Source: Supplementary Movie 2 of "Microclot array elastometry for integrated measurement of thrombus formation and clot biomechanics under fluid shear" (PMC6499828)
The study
The authors build a microfluidic device in which human platelets flow past an array of tiny collagen tissues, each hung between the heads of two flexible PDMS micropillars in a microwell. The collagen tissues were shaped by endothelial cells (HUVEC), most of which were then removed with trypsin to leave nearly bare collagen, as a model of exposed matrix at a vessel injury. Micropillar bending reports force.

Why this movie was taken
It is part of the basic description of the device. It shows one collagen microtissue, in top view, while human platelet-rich plasma is perfused through the channel. Platelets are stained with BCECF (green); the collagen is not labelled. Single-panel widefield fluorescence, 10x objective, 1.25 frames per second for 4 min (300 frames); the printed clock is min:s. No scale bar is shown. The shear rate, flow direction and anticoagulant are not stated for this movie; the standard condition was citrated plasma, often at 500 per s.

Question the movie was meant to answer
How does the platelet fluorescence on and around the collagen microtissue behave over time during flow, and where?

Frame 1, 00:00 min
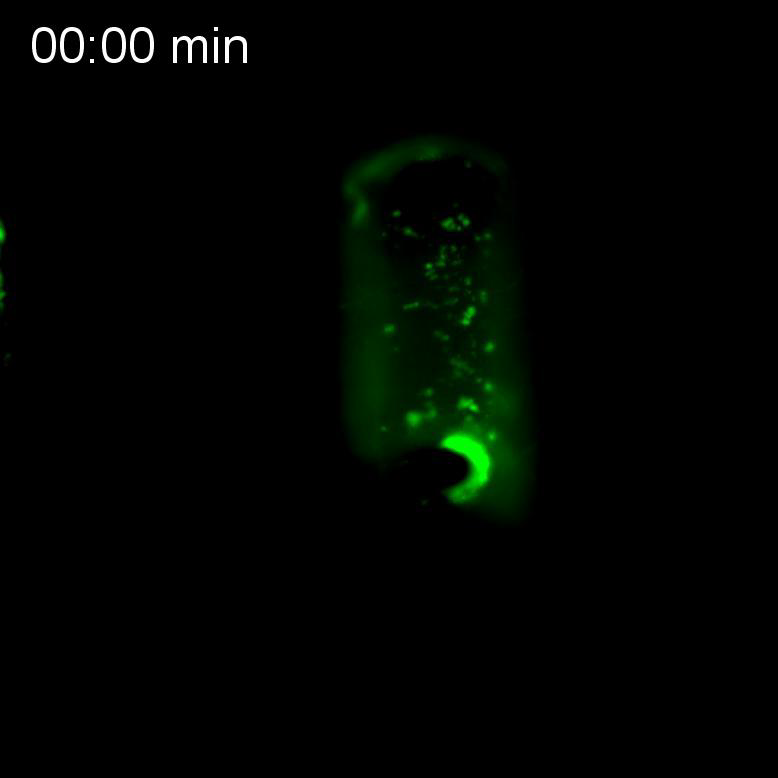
Platelets in flowing plasma are meeting a strip of nearly bare collagen held between two flexible micropillars, a stand-in for matrix exposed by vessel injury. From other work, plasma von Willebrand factor coats collagen and tethers passing platelets through GPIb; GPVI and integrin α2β1 then activate and anchor them. Released ADP and thromboxane recruit more platelets, which αIIbβ3 links through fibrinogen into aggregates whose actomyosin can pull on the matrix. If this plasma is citrated, low calcium should restrain thrombin generation and weaken integrin binding. The movie asks where platelets accumulate and whether those deposits grow, hold or detach; without a measurement of pillar bending, brightness alone does not report force.

Capture has apparently begun before the clock starts. BCECF-labelled platelets sit as scattered puncta and small clusters along the span between the dark pillar heads, some in short rows that may follow collagen fibres, while much of the strip is still sparsely covered. The densest deposit is a crescent hugging one side of one pillar head, perhaps where wrapped collagen or slow local flow favours retention. The hazy signal lining the well is probably out-of-focus platelets or free dye. One frame cannot separate firm adhesion from transient tethering.

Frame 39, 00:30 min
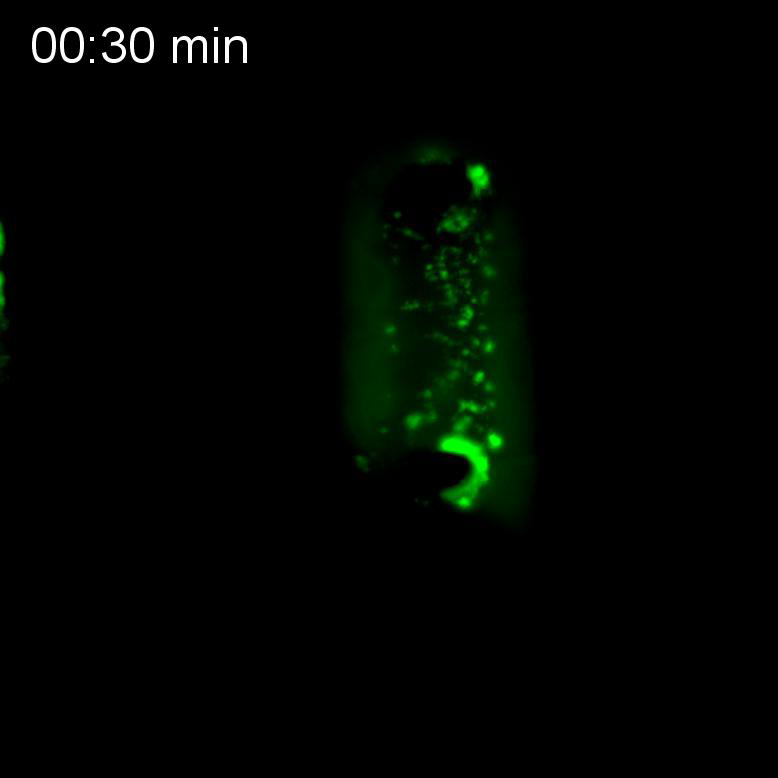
Platelets are now accumulating by two routes: piecemeal capture along the collagen and abrupt arrival of larger masses. Nearly all clear puncta present at the start (about nine in ten) still have signal at the same place at 30 s, which favours firm adhesion, probably through GPVI and α2β1, over transient tethering. New platelets fill gaps between them, mainly on the half of the span in line with the crescent, perhaps because flow delivers more platelets there or more collagen is exposed.

A dense clump appears on the far pillar head at 4 s and stays. That is too fast for growth from single platelets, so a preformed aggregate probably lodged there. Most of the hazy arc behind that head had already gone within the first second, about 3 s earlier, so it was loose passing platelet material and not clearly the clump's source. Near 0:18 a blurred mass passes just outside that head's inner edge, and the cluster there broadens within the next two seconds, as if it took a piece. By 0:29 another clump sits beside the crescent, whose outer end has also thickened. Neither pillar head visibly shifts, so contraction is not yet evident.

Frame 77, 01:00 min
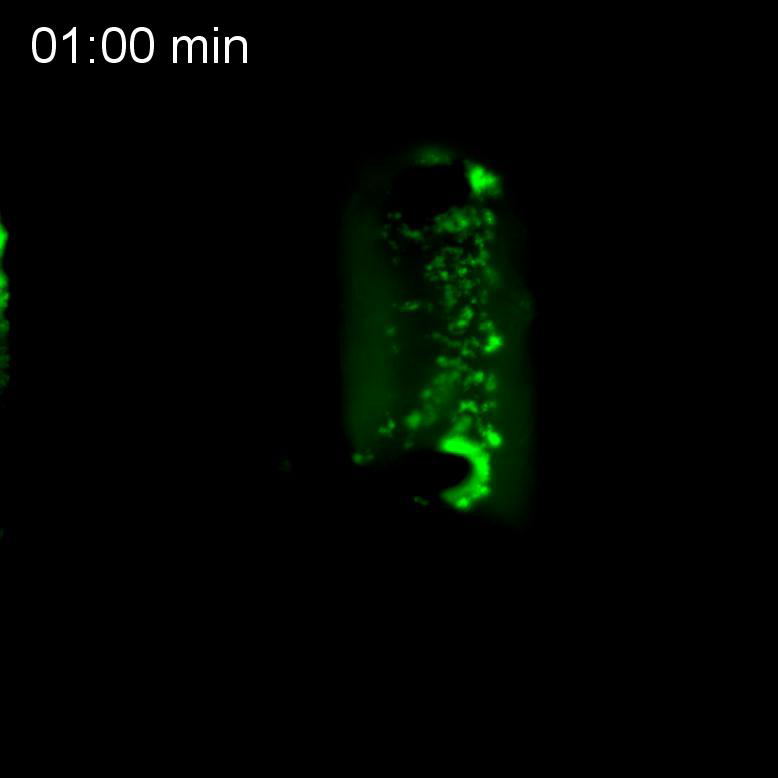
Growth is now concentrating on platelets already attached, so capture is giving way to local aggregation. Along the strip's more heavily covered edge, separate puncta thicken and begin to merge into a beaded line. One mid-span cluster grows steadily from about 30 to 45 s, its local signal nearly doubling, then more slowly. That gradual course fits recruitment of single platelets or very small groups, probably drawn in by released ADP and thromboxane that activate αIIbβ3 on arrivals.

The clump on the far pillar head behaves differently: it gains an outward lobe within about a second near 45 s and keeps it, so a small preformed aggregate probably docked there. The cluster at that head's inner edge spreads to the strip's edge.

The opposite half stays sparse, its few platelets mostly fixed, which suggests a lasting difference in delivery or exposed collagen. Small clusters beside the near pillar, by contrast, appear and rearrange, so their attachment there is looser. The crescent barely grows, and the pillar heads show no clear inward movement: aggregation is visible, contraction is not.

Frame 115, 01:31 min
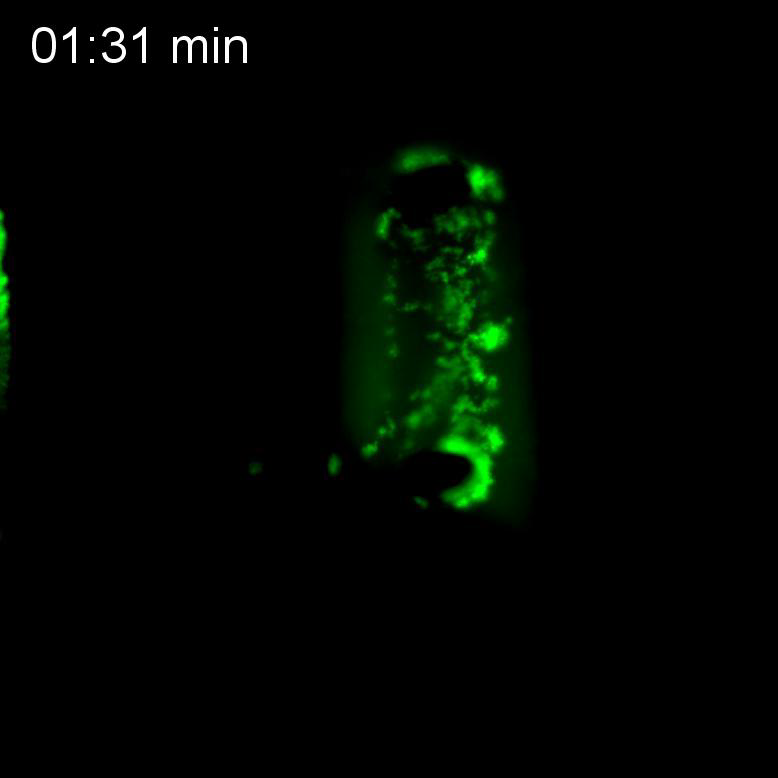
Platelet masses are now both being caught and coming loose, so the deposit reflects a balance between adhesion and drag. The mid-span edge cluster enlarges abruptly at 1:08, within a single second, and keeps the gain; a preformed aggregate was probably captured through αIIbβ3 bridges. A blurred mass lingers just outside it at 1:10–1:12, after the jump, and leaves little behind except perhaps a thin outward spike, so not every passing mass is caught. Between 1:20 and 1:26 platelets form a continuous strand from this region toward neighbouring clusters.

Beside the near pillar, a clump grows by 1:16, then parts from the tissue, creeps away and slows; a fainter clump ahead of it drifts the same way. Both are probably dragged along a surface or on weak tethers. Their direction suggests that flow meets the heavily covered edge first, favouring delivery over collagen exposure as the cause of the asymmetry.

The sparse edge gains a row of platelets and a corner cluster. At 1:30 a patch behind the far head also brightens nearly twofold in one step, just as a faint mass on that head's shoulder disappears, and it persists: probably another captured aggregate. Neither head clearly moves inward.

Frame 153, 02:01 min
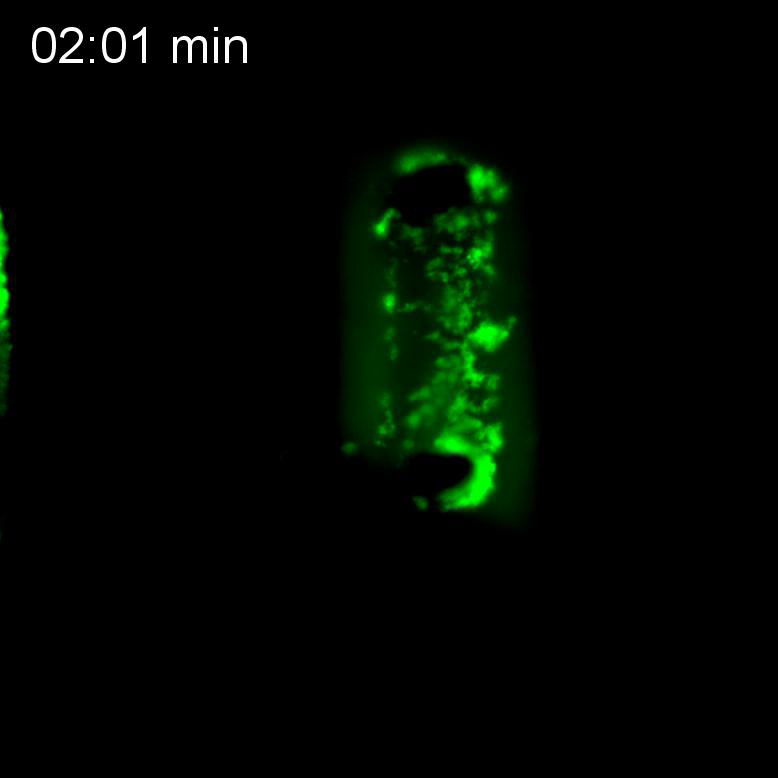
Platelets on the sheltered edge are now shedding and rebuilding, while those on the heavily covered edge hold. The two drifting clumps and the bright part of the corner cluster beside the near pillar leave almost together: at 1:40 the clumps are faint and smeared while the corner piece stretches away from the tissue toward them, and within another second all are gone. They probably formed one string, perhaps linked by VWF or stretched platelet membrane, whose anchor failed under drag; a brief rise in flow could also explain it. The outward stretching supports flow running from the covered to the sheltered edge. Thin remnants or new arrivals mark the same corner by 1:46, and by 1:56 another clump sits there and shifts outward by 2:01.

Firmly held platelets keep gathering others: the crescent thickens, the far-head clump gains outward bulk, and the mid-span edge cluster broadens. At 2:00–2:01 one sparse-edge cluster nearly doubles in brightness, too abruptly for single-platelet capture. Diffuse BCECF signal across the whole well dips at 1:59 and then rises above its earlier level, perhaps denser plasma arriving, but this adds only slightly to any deposit's brightness. The pillar heads still show no clear inward shift.

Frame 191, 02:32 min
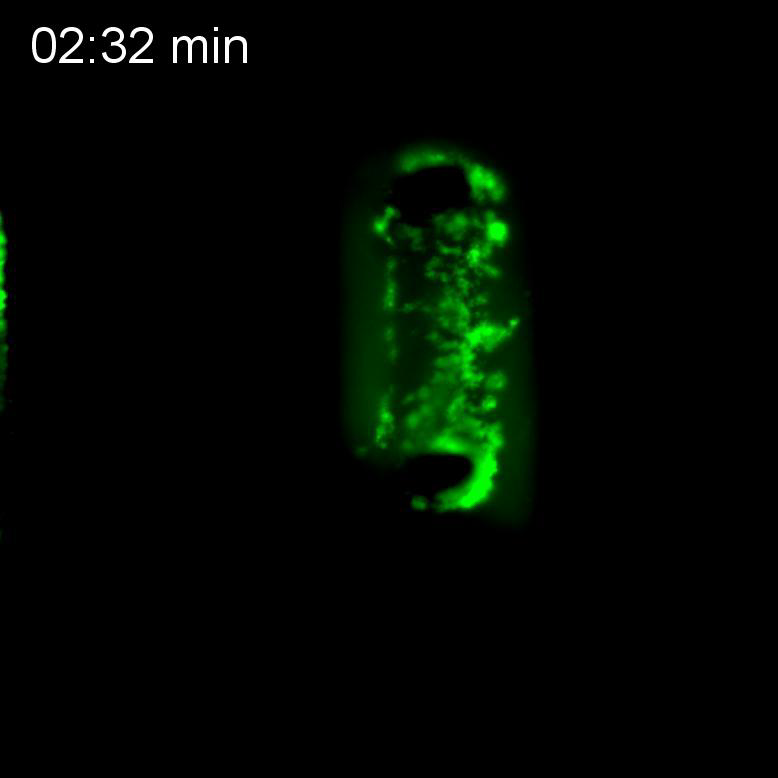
Platelet aggregates are still lodging on the heavily covered edge while adherent clusters there change shape. By 2:06 a compact, rounded clump sits on that edge beside the far pillar, with a blurred mass just outside it that is gone by 2:12; the clump then holds its place. So sudden an arrival suggests a preformed aggregate captured by adherent platelets, probably through αIIbβ3-fibrinogen bridges.

The mid-span cluster narrows into a persistent outward arm with a bright tip. Platelets may be compacting, or loose ones leaving; an arm apparently facing the flow probably needs support from a fibre or strand. Toward the near pillar, diffuse platelets resolve into rounded knobs.

On the sparse edge, the cluster that brightened at 2:01 is a thinner streak by 2:06, so much of that suspected capture was brief or was redistributed. The near-pillar clump moves slightly farther out, then disappears by 2:12, while the neighbouring corner cluster regrows from 2:16. The pillar heads show no clear inward shift, so local compaction has not become measurable tissue contraction.

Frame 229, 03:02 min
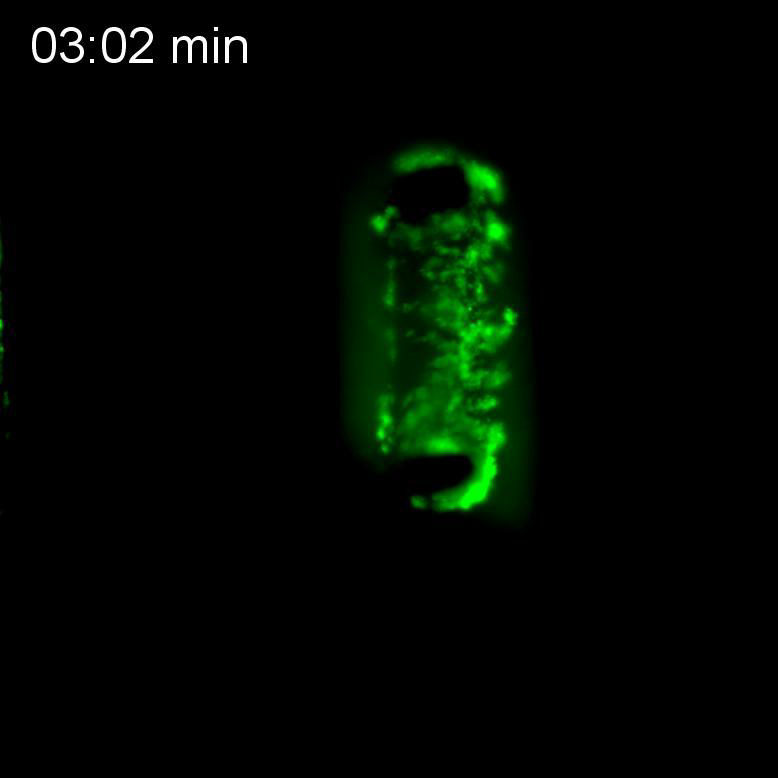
Platelet deposits are now mainly remodelling and growing outward, with few large captures. On the heavily covered edge, the arm's tip bends toward the far pillar and thickens into a knob by 3:02 while its bright base becomes more diffuse. Toward the near pillar, rounded knobs stretch into short fingers across the strip by about 2:50. Platelets probably add first where the deposit projects into the stream, while drag rearranges weak bonds. The stretching weakens my suggestion of lasting compaction.

New sharp puncta appear between the arm and the far pillar from 2:47, consistent with continuing capture of single platelets or small groups. On the sheltered edge, the corner cluster fills in as separate beads and holds; a faint clump outside it moves farther away by 2:47 and is gone by 2:52, another small loss.

The neighbouring tissue's visible edge shrinks abruptly by 2:36, through shedding or movement out of view. Here the pillar heads still show no clear inward shift.

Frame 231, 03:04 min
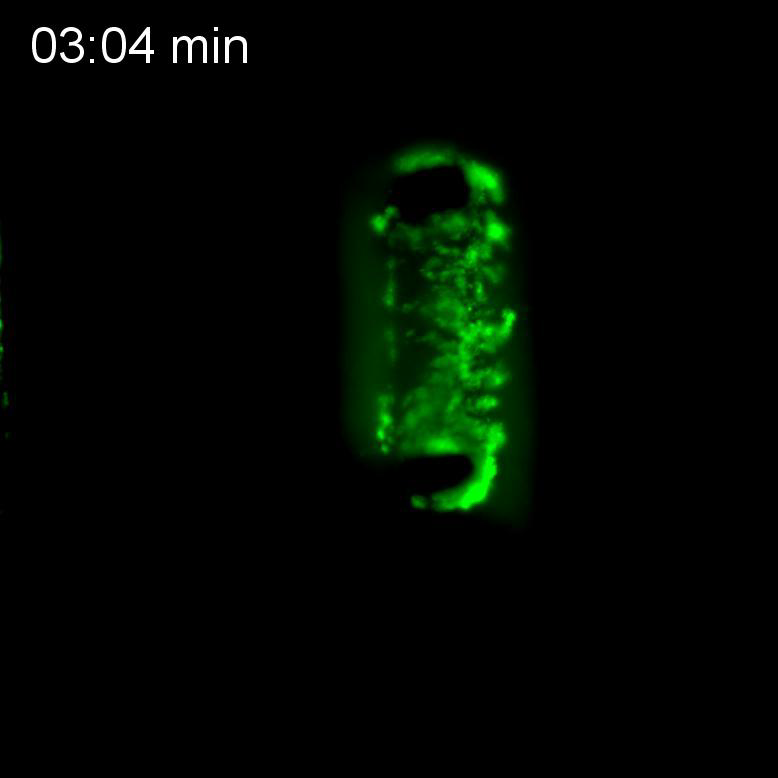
Platelets hold almost everywhere over these two seconds, with no clear capture or loss. The deposits at both pillar heads, the sheltered-edge beads and the refilled corner cluster keep their places, so most attachments are withstanding drag on this timescale.

The small changes are on the heavily covered edge, where the platelet arm's outer knob narrows and joins its shaft more smoothly into a hook, and the outer end of the next finger toward the near pillar looks slightly more compact. Because the hook's base stays put, its platelets are probably shifting on flexible bonds, bending in the flow or tilting through the focal plane, rather than adding mass. Active contraction within the aggregate is possible, but two seconds of shape change cannot show it, and the pillar heads do not visibly move. The deposit thus appears firmly anchored near the collagen but still pliable at its outer tips.

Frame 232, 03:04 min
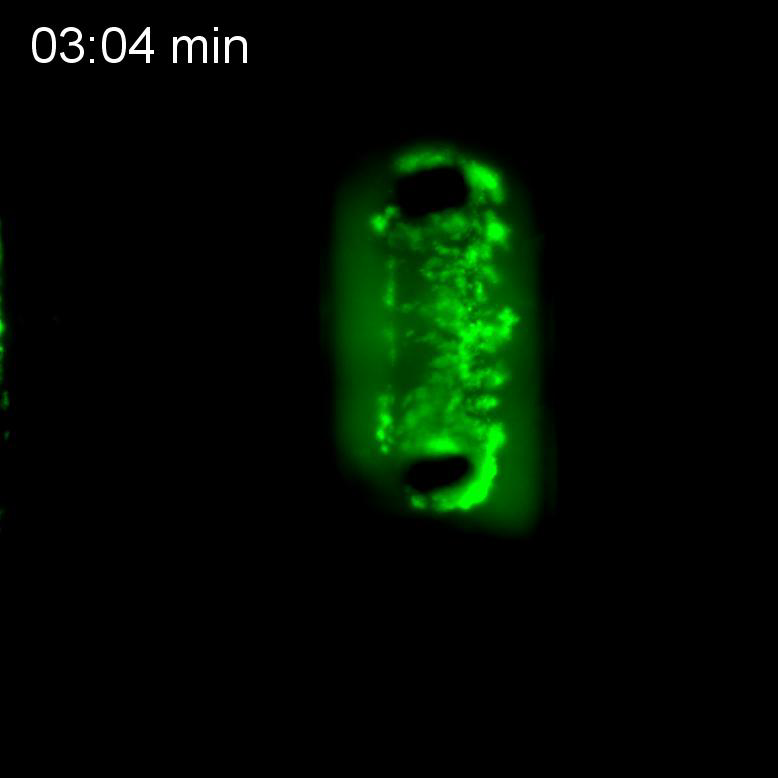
A cloud of suspended platelets, probably including large aggregates, crosses the well within a single clock second, while the adherent deposits hold. Diffuse BCECF signal rises on both sides of the strip and over it, and outlines the dark pillar heads more fully, whereas the beads on the sheltered edge, the crescent and the far-head clumps keep their places and gain little beyond this added haze. That is too fast and too widespread for new adhesion. The haze is strongest in broad bands running across the strip, from the covered side to the sheltered side, as out-of-focus masses carried along that axis would look; evenly spread free dye fits less well. A step in excitation also fits poorly, because bright and dim regions gain the same amount and not in proportion, though brief stray light cannot be excluded.

At the same time, the hook's tip thickens and gains an outward lobe. Its platelets probably caught a small aggregate at this exposed point, though reorientation remains possible. The near pillar's dark area looks smaller because haze now reveals its edge, not because the tissue contracted.

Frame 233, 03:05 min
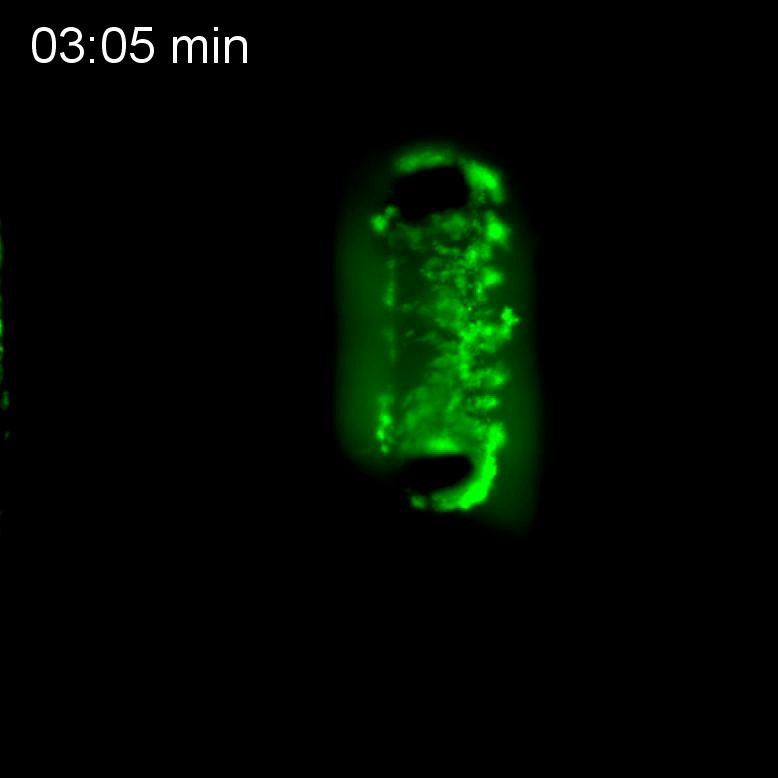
Platelets on the heavily covered edge have probably just captured a piece of a passing aggregate. A compact, bright clump now sits between the hooked arm and the far pillar, where only fainter platelets lay about a second earlier. Single-platelet recruitment could hardly build it so fast; a preformed mass bridged by αIIbβ3 to platelets already there fits better, though one frame cannot show that it will hold.

The diffuse BCECF signal has roughly halved its excess on both sides of the strip, while the crescent, sheltered-edge beads and far-head clumps stay put. So brief a rise argues against lasting filling of the well. The haze now forms two bands across the strip in different places from a second ago, which favours a succession of out-of-focus aggregates passing over, possibly the new clump's source.

The hook's tip narrows but keeps its outward lobe, so some of its apparent thickening was probably haze or reorientation. The near pillar's dark outline widens as haze clears, which is not evidence of tissue relaxation.

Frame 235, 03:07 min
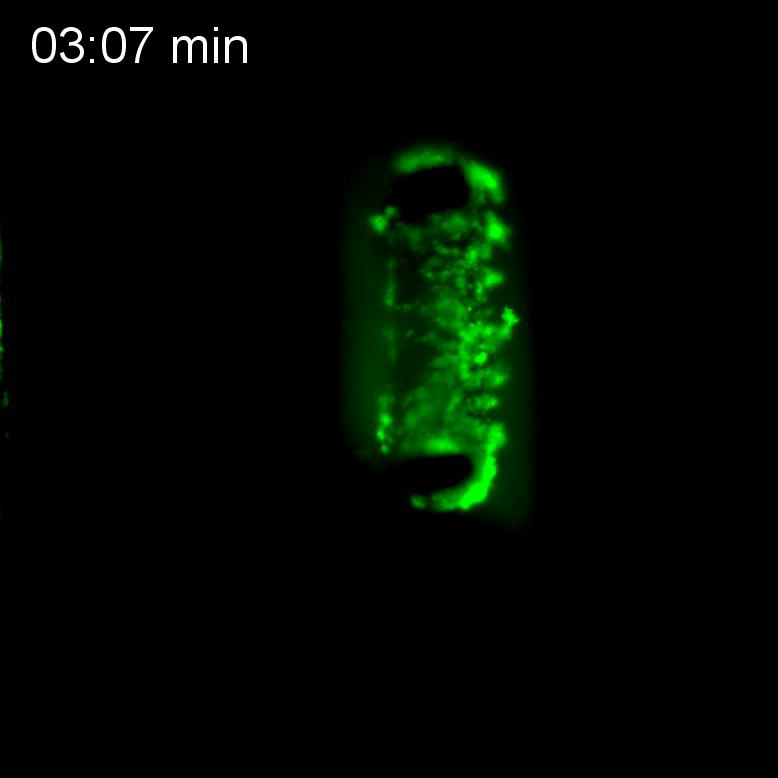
A compact platelet aggregate has probably just lodged in the pocket between the hooked arm's base and the next finger toward the near pillar. At most a faint patch lies there about a second earlier; it then appears rounded and sharp, too fast for growth from single platelets. Its sharpness suggests it has stopped or slowed, since an aggregate moving with the stream would probably blur. The projecting arms may slow local flow and offer αIIbβ3 contacts on several sides, but one frame cannot show that it will stay.

The clump caught by 3:05 on the far-pillar side of the hook holds, which supports real capture, and the hook keeps its outward lobe.

Diffuse BCECF signal is now almost back to its level before 3:04, so the whole pulse lasted under three seconds. Two clumps arriving during it suggest that a group of aggregates swept across the strip and the covered edge kept some of them; dye alone would not leave clumps behind. The pillar heads do not visibly move.

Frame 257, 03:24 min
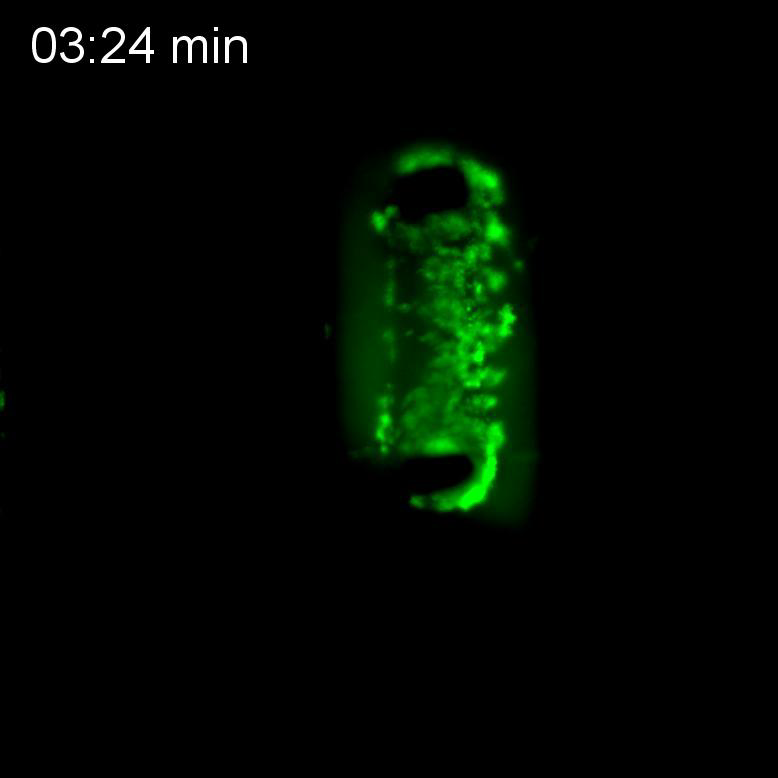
Platelets caught in the pocket beside the hooked arm are staying attached and gathering neighbours, which supports real capture there. The compact clump that lodged by 3:07 keeps its place for 17 s and lengthens slightly, and by 3:21 a second bright patch joins the base of the finger just toward the near pillar and persists. The clump beside the far pillar head also gains an inward extension. Outside the covered edge near that pillar, a small spot appears by 3:16 and holds, probably tethered by a strand too faint to see. Beyond the sheltered edge, a faint fragment comes to rest abruptly at 3:23, probably shed material caught downstream.

The hook's tip loses its side lobe by 3:16, regains a spiky one by 3:19, and is blunter at 3:24, while its base stays fixed. This to-and-fro favours flexible platelet bonds moving in flow over steady growth or contraction.

Diffuse BCECF signal returns to its level before the 3:04 pulse, then shows a second, weaker pulse at 3:15 and starts to rise again at 3:24. Suspended platelets therefore seem to reach the tissue in brief bursts over a steady background. The pillar heads show no clear inward shift.

